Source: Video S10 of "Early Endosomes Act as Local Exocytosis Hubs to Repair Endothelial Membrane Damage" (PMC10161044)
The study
The authors use a two-photon laser to wound the plasma membrane of cultured human umbilical vein endothelial cells (HUVEC) and film how internal membrane compartments behave while the cell responds.

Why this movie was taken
It follows two pH-sensitive reporters together in one cell. Green is VAMP2-SEP, a SNARE fusion protein tagged with superecliptic pHluorin; red is TfR-pHuji, transferrin receptor, used as an early endosome membrane protein. Both tags are dim at acidic pH and brighter at neutral pH; overlap looks yellow. Single merged confocal view. The red triangle marks the wound region; the white circle in the first frame is probably the laser target. White arrows, if present, were added by the authors. Frames are 1.49 s apart; the printed clock runs from -00:02 (before wounding) to 00:41, with wounding at 0. Scale bar 10 µm.

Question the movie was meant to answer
Do the VAMP2 and TfR signals change after a laser wound, and if so where, when and in what relation to each other?

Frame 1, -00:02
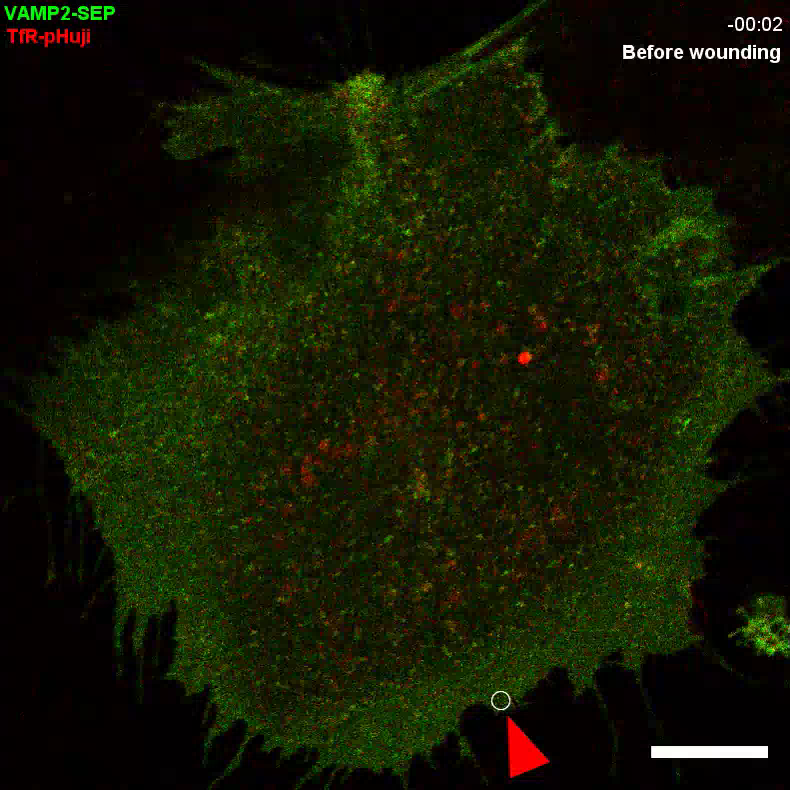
This endothelial cell is intact and unwounded, its plasma membrane sealing a low-calcium cytoplasm from the calcium-rich medium. Beneath that membrane, the cell continually takes up transferrin receptor into acidic early and recycling endosomes and returns it to the surface. VAMP2, a vesicle SNARE, pairs with SNAREs on target membranes to drive fusion, and in HeLa cells it is the main vesicle SNARE for fusing TfR-carrying recycling vesicles with the surface [PMC4571095]. Both pH-sensitive tags should face the vesicle lumen, so acid quenches them; they brighten if a vesicle opens to the outside, or if its lumen loses acidity without fusing.

At rest, the VAMP2 reporter forms a diffuse haze over the cell, strongest in its thin margin and along the spiky edge protrusions, as expected for a pool already on the surface at neutral pH. TfR-pHuji gives a weaker haze of the same kind, plus faint puncta in the cell's interior, probably endosomes that are only partly quenched, and one much brighter spot whose identity is unclear. A few puncta carry both signals, so some compartments may share the two proteins, but many acidic vesicles could be present and invisible.

The laser will target the thin margin, where both reporters are diffuse and no bright compartments are seen. In other cells, calcium entering through such a tear triggers vesicle fusion and repair; the test is whether, where and in what order these compartments respond.

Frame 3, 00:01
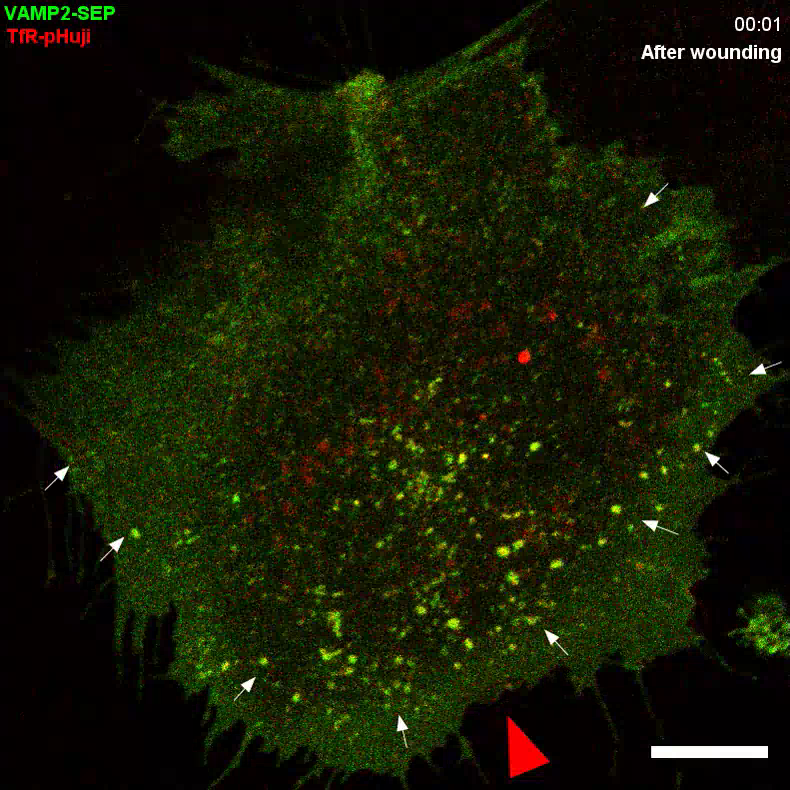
Within about 1.5 s of wounding, the cell has de-acidified many compartments carrying both VAMP2 and TfR. Dozens of puncta and a few short tubules have brightened in both reporters, which supports the earlier suspicion of a hidden, quenched pool of early or recycling endosomes. Neither reporter visibly leads at this frame rate.

The compartments light up across the wounded half of the cell, roughly 30 µm inward and along both flanks, while the far half is nearly unchanged. Motors carry vesicles at only about 1 µm/s, so these endosomes were probably unmasked in place by a fast-spreading signal; calcium entering through the tear is the likely candidate. Few mark the wound margin itself.

Calcium-triggered fusion would open their lumens to neutral medium, but proton leak or pump failure without fusion would look the same, and their compact shapes show no spread into the plasma membrane yet. The TfR-only clusters and bright spot barely respond, so the change is selective.

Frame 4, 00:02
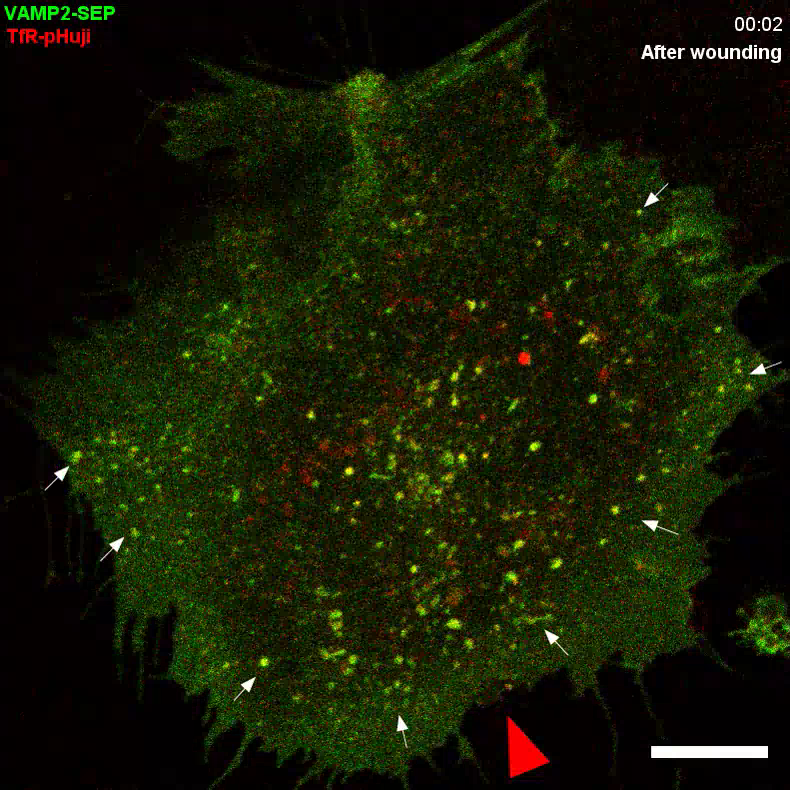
The de-acidification response is still spreading. Compartments carrying both VAMP2 and TfR now light up across parts of the cell that were quiet a frame ago: the central region around the unresponsive TfR spot, both flanks, and a few sites toward the far end. The outer limit has moved from roughly 30-35 µm from the wound to over 40 µm, so it is advancing at several µm/s, slower than the first burst. That fits a signal such as calcium diffusing inward while the cytoplasm buffers it, though calcium is not imaged here.

Behind this front, some of the first responders, especially peripheral puncta nearer the wound, have already dimmed or vanished in both reporters, while others persist. Loss of both signals within 1.5 s fits vesicles fusing and releasing their proteins into the plasma membrane, and fits sustained pump failure less well. Re-acidification or movement out of focus could look the same.

At the wound the cell's edge has drawn back by about 2 µm, and one small punctum carrying both proteins sits on the torn rim. There is no broader patch there, so most of the response lies away from the wound, in compartments spread through the cytoplasm.

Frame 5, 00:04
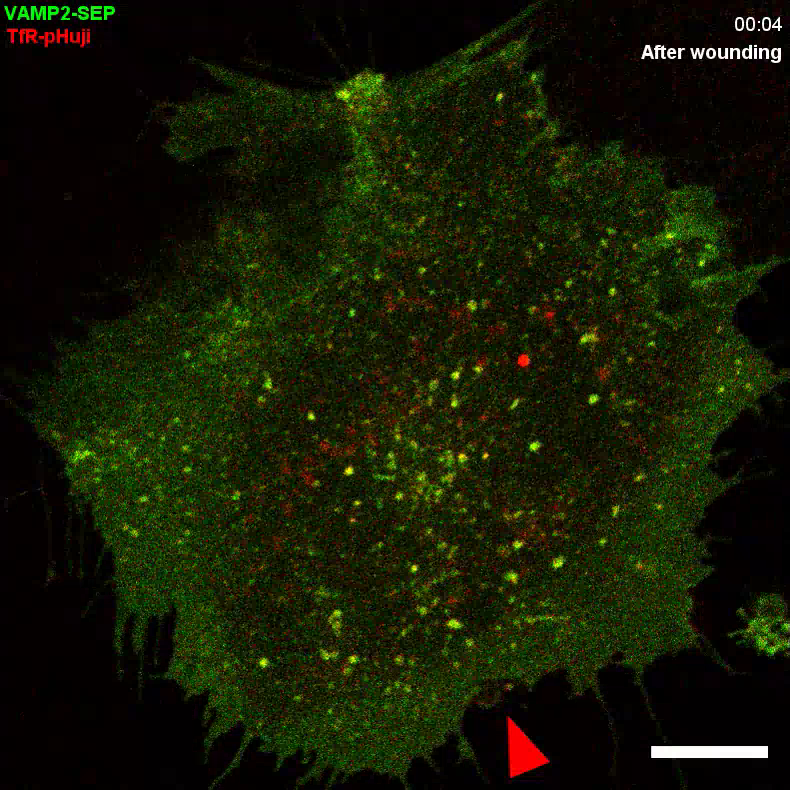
The de-acidification response has now reached the far end of the cell. New puncta carrying both VAMP2 and TfR light up about 50 µm from the wound and along the flank beside it, so the front is still advancing at several µm/s, as a diffusing or relayed calcium signal might.

Behind it, many small peripheral compartments on both flanks and nearer the wound have dimmed, and some of the released signal seems to spread. On one flank a compact spot has become a broader patch. About 8 µm inside the wound, a compartment that lit up as a short streak has lengthened from about 3.5 to 5 µm without brightening much overall, so its proteins have probably redistributed along a tubule or surface fold. Between the puncta, the diffuse VAMP2 haze in the wounded half is roughly a tenth brighter than before wounding. Together these favour exocytosis, with vesicle proteins moving into the plasma membrane, although ruffling or out-of-focus vesicles could contribute.

Many larger interior puncta instead remain bright and nearly stationary. They may have fused but held their cargo clustered, or lost acidity without fusing. The TfR-only spot still does not respond. The edge is slightly notched at the wound, with only a small punctum and faint TfR-rich material there and no dense accumulation of either protein.

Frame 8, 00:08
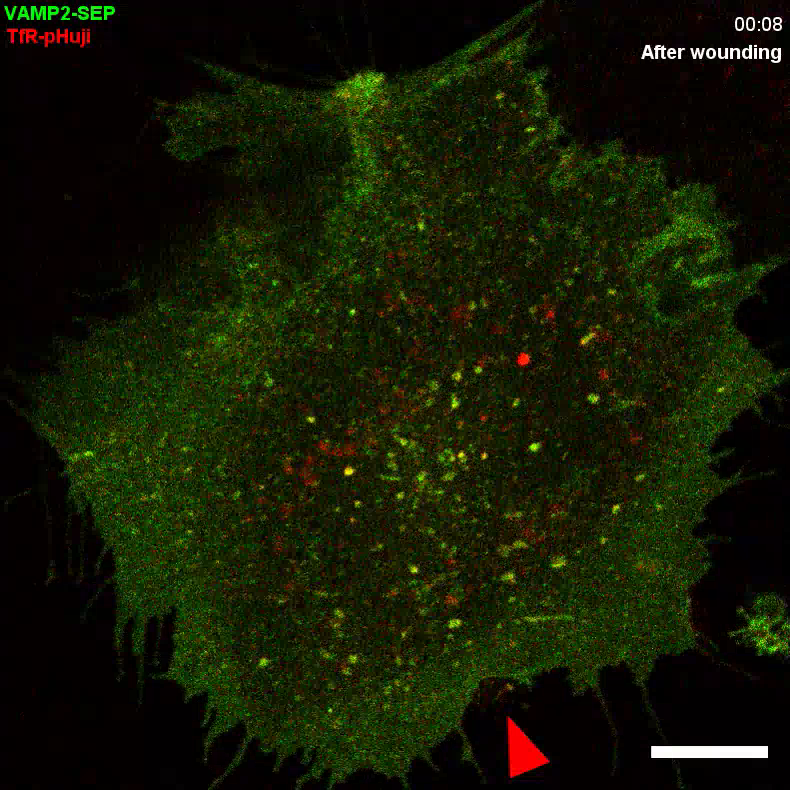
The cell has passed from recruiting compartments to clearing them. Few new ones light up, while many small VAMP2- and TfR-positive puncta at the far end, along both flanks and near the wound fade, losing both signals roughly together over several seconds; a typical responder keeps only about a third of its peak rise. Fusion followed by spread into the plasma membrane would do this, but so would resealing and re-acidification. The VAMP2 haze between them stays raised as they fade, which fits delivery to the surface better.

The larger interior compartments dim more slowly and hold their positions. The streak inside the wound reached over 6 µm at 00:05 and has begun to shorten, with its summed signal still nearly unchanged, so it gained length by spreading its cargo rather than by more compartments lighting up. The broad patch on the flank has narrowed to a streak about 2 µm long that does not spread further, so it could be cargo held along a membrane fold.

On the opposite flank, puncta have given way to curved, VAMP2-rich ridges, probably ruffles in which folded surface membrane concentrates the signal; added vesicle membrane might contribute. The wound notch has deepened, with faint TfR-rich material at its edge and still no dense patch of either protein.

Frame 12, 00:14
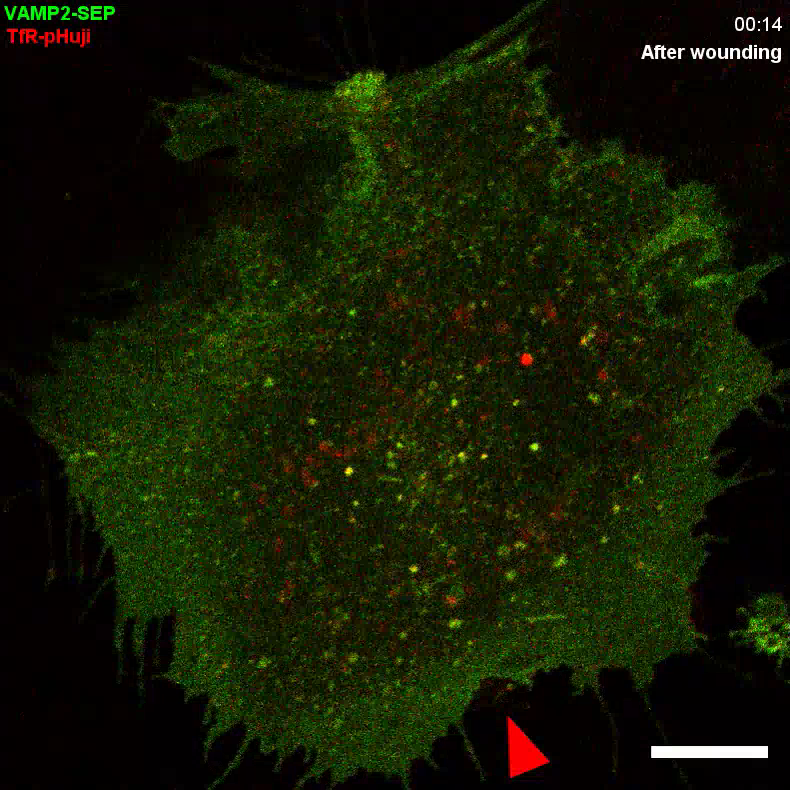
The cell is now only clearing its responding compartments, and more slowly than before. Over about 6 s, with hardly any new ones lighting up, VAMP2 and TfR signals fade together from puncta at the far end, in the centre and along the margin beside the wound. The streak inside the wound shortens from about 5 to 3.5 µm and loses over a third of its signal, while a shorter central one remains.

A minority of bright interior compartments stay almost unchanged and in place, so responders clear at very different rates. Gradual fading without movement fits slow cargo escape into the plasma membrane, or re-acidification after brief fusion or temporary pump failure. The diffuse VAMP2 haze does not fall as the puncta clear, and stays about a tenth above its level before wounding. Re-acidification alone should return the cell to that level, so at least part of the protein has probably been added to the surface. The TfR-only clusters fade only slightly over this interval, so bleaching cannot explain the clearing; the bright spot says little, because its display is saturated.

The VAMP2-rich ruffles persist on the flank. The wound notch has not widened further, and only a narrow VAMP2-rich lip shows on one of its corners; these reporters cannot show whether the membrane has resealed.

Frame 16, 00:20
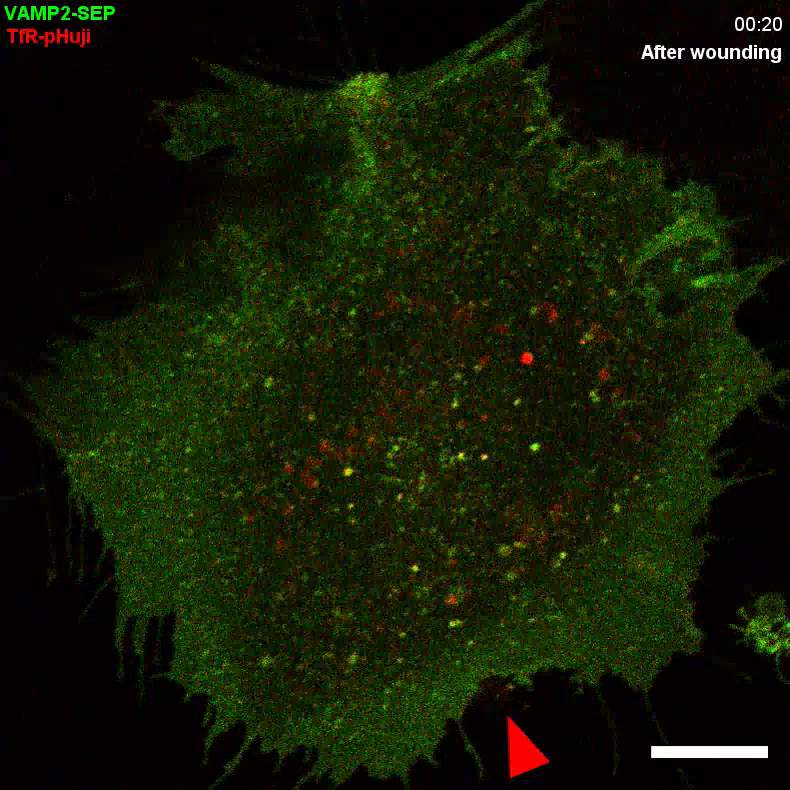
The cell keeps clearing its responding compartments, with no new wave of de-acidification, and it now begins to push its margin outward beside the wound. The streak inside the wound breaks into fragments and loses about half its remaining signal over 6 s until it is nearly lost in the surface haze. Its pieces do not move away, which fits cargo draining into the plasma membrane or gradual re-acidification better than transport.

Several interior compartments carrying both VAMP2 and TfR remain bright and almost stationary 20 s after wounding. For these, rapid full collapse into the plasma membrane is unlikely; they are probably either fused with retained cargo or still intact with a near-neutral lumen. One larger compartment on the wounded side resolves into a compact bright spot beside a fainter remnant, perhaps two neighbouring vesicles or one remodelling.

The margin between the wound and the ruffled flank advances by up to about 1 µm, starting to fill the bays between its spikes, probably by lamellipodial growth. The ruffles persist. The wound notch itself does not close; it keeps the faint TfR-rich material, and the VAMP2-rich lip on one corner is about one and a half times as bright as the ordinary rim.

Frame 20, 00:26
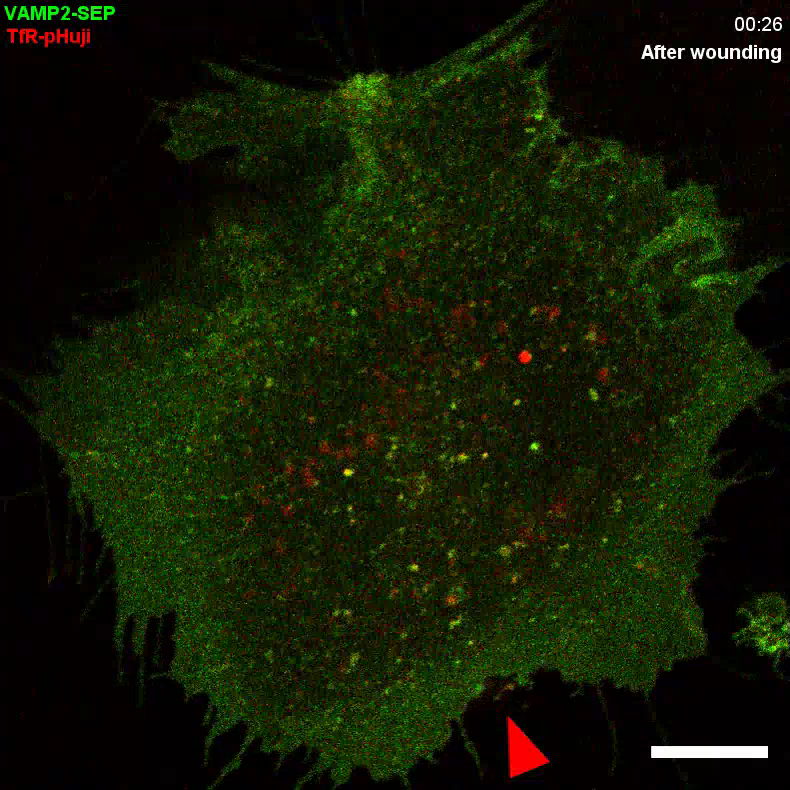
The cell is still clearing its de-acidified compartments one at a time, with no second wave of response, while its margin beside the wound keeps spreading. On the wounded side, a bright compartment carrying both VAMP2 and TfR fades in place over about 4 s, while another about 5 µm away barely changes. Because neighbours share the same cytoplasm, each compartment's own state probably sets when it clears, such as how fast its proton pump recovers or whether a fusion pore has opened or closed.

The persistent compartments hold position but differ in reporter balance, some VAMP2-rich and others TfR-rich. Unequal cargo could explain this. Partial re-acidification could tilt a compartment toward TfR but not toward VAMP2, because pHluorin responds more steeply to acid than pHuji [PMC7930027] and should lose proportionally more light.

The margin between the wound and the ruffled flank advances by about another 1 µm. The ruffles thin into narrower, looping ridges, so actin-driven surface remodelling probably continues there too. The wound notch stays open, but VAMP2 now gathers in a second compact patch about 1 µm wide, on the opposite lip, together with some TfR. This could be membrane added at the torn rim or simply a local fold.

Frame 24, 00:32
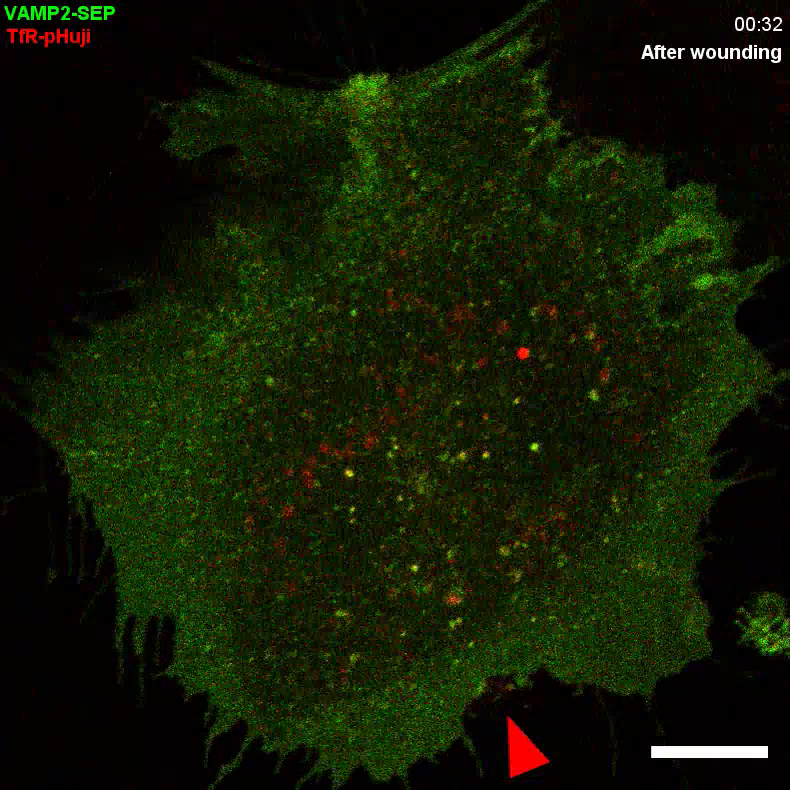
The cell's endosomal response has almost reached a plateau, while its margin beside the wound continues to advance. About 30 s after wounding, a small set of compartments stays de-acidified as the last weaker ones slowly dim. The bright compartments carrying both VAMP2 and TfR hold their places and most of their signal, and a few fainter ones on the wounded side lose contrast. No new wave appears.

The VAMP2-rich and TfR-rich compartments also keep roughly separate reporter balances over these 6 s. Progressive re-acidification below about pH 7.2 should dim pHluorin proportionally more than the less steeply responding pHuji, leaving compartments increasingly TfR-rich. That shift is not obvious, so differences in cargo seem more likely, though slow bleaching of pHuji could hide a small one and lumens held at different steady pH remain possible. Their long survival probably means slow pump recovery or cargo trapped after fusion.

Between the wound and the ruffled flank the edge moves out by about another 0.5 µm along much of its length, adding roughly 7 µm² of spread cell. The ruffles broaden again and gather into a compact VAMP2-rich fold, so surface remodelling continues. The wound notch stays put; its TfR-rich material is if anything fainter, while both VAMP2-rich lips remain.

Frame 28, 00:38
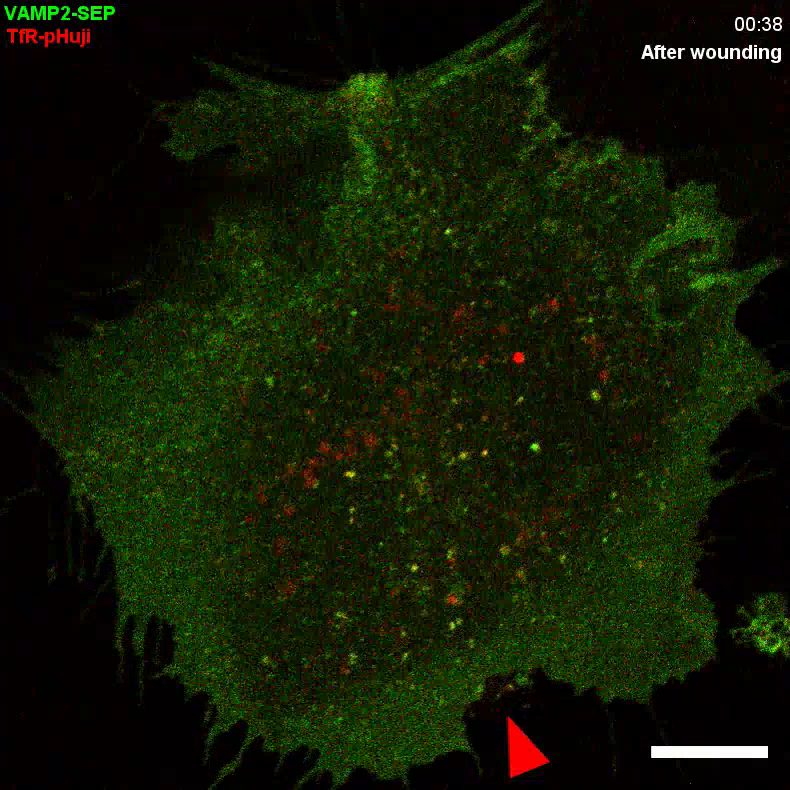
The cell stays on its plateau: the compartments that remained de-acidified after the first wave keep their VAMP2 and TfR signals and places, with only slight dimming. Nearly 40 s after wounding, these lumens are probably held near neutral pH, whether sealed with slow proton pumping or still open to the medium with trapped cargo.

One compact punctum carrying both proteins newly brightens in the far half of the cell, about 40 µm from the wound. It probably reports a single late fusion or de-acidification, since its neighbours stay quiet, but it appears only in this last frame, so arrival into focus is possible.

The TfR-only spot drifts about 0.5 µm while nearby compartments hold still, so it is a separately mobile structure, not one fixed in place. The margin between the wound and the ruffled flank still spreads, adding about another 8 µm², with its bays between spikes now largely filled. On the ruffled flank, the compact VAMP2-rich fold draws out into a ridge along an edge protrusion, probably continued actin-driven remodelling. The wound notch has not closed, and the small VAMP2-rich patches on its two lips persist without growing.

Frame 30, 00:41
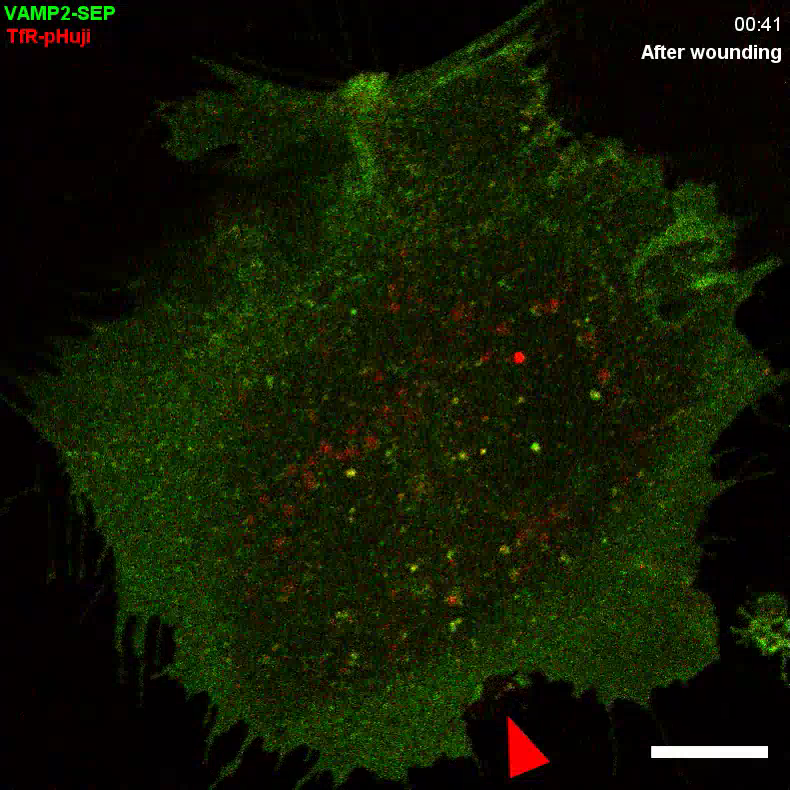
The cell ends the movie on its plateau, with most persistent VAMP2- and TfR-positive compartments still de-acidified and in place, while a few weak ones on the wounded side fade. The late punctum in the far half loses both signals over the next two frames, with no neighbour joining in. Brief fusion followed by cargo spread could explain this, as could passage through focus, but it is not a renewed response. The TfR-only spot wobbles by a fraction of a micron and returns, so it is probably loosely confined rather than being transported.

The margin between the wound and the ruffled flank keeps advancing to the end, having gained about 30 µm² since 00:08. The notch remains open beside it, with one small VAMP2-rich patch on each lip.

Overall, VAMP2 and TfR brighten together within about 1.5 s, spread across the cell over about 4 s, then clear unevenly, leaving fewer than one responder in ten still bright. The wound lips gain only small VAMP2 patches, so the wound triggers a mostly shared, cell-wide endosomal response. The raised VAMP2 haze and the lengthening streak favour exocytosis as a main contributor, but these reporters cannot fully separate it from de-acidification without fusion, or show when the membrane resealed.

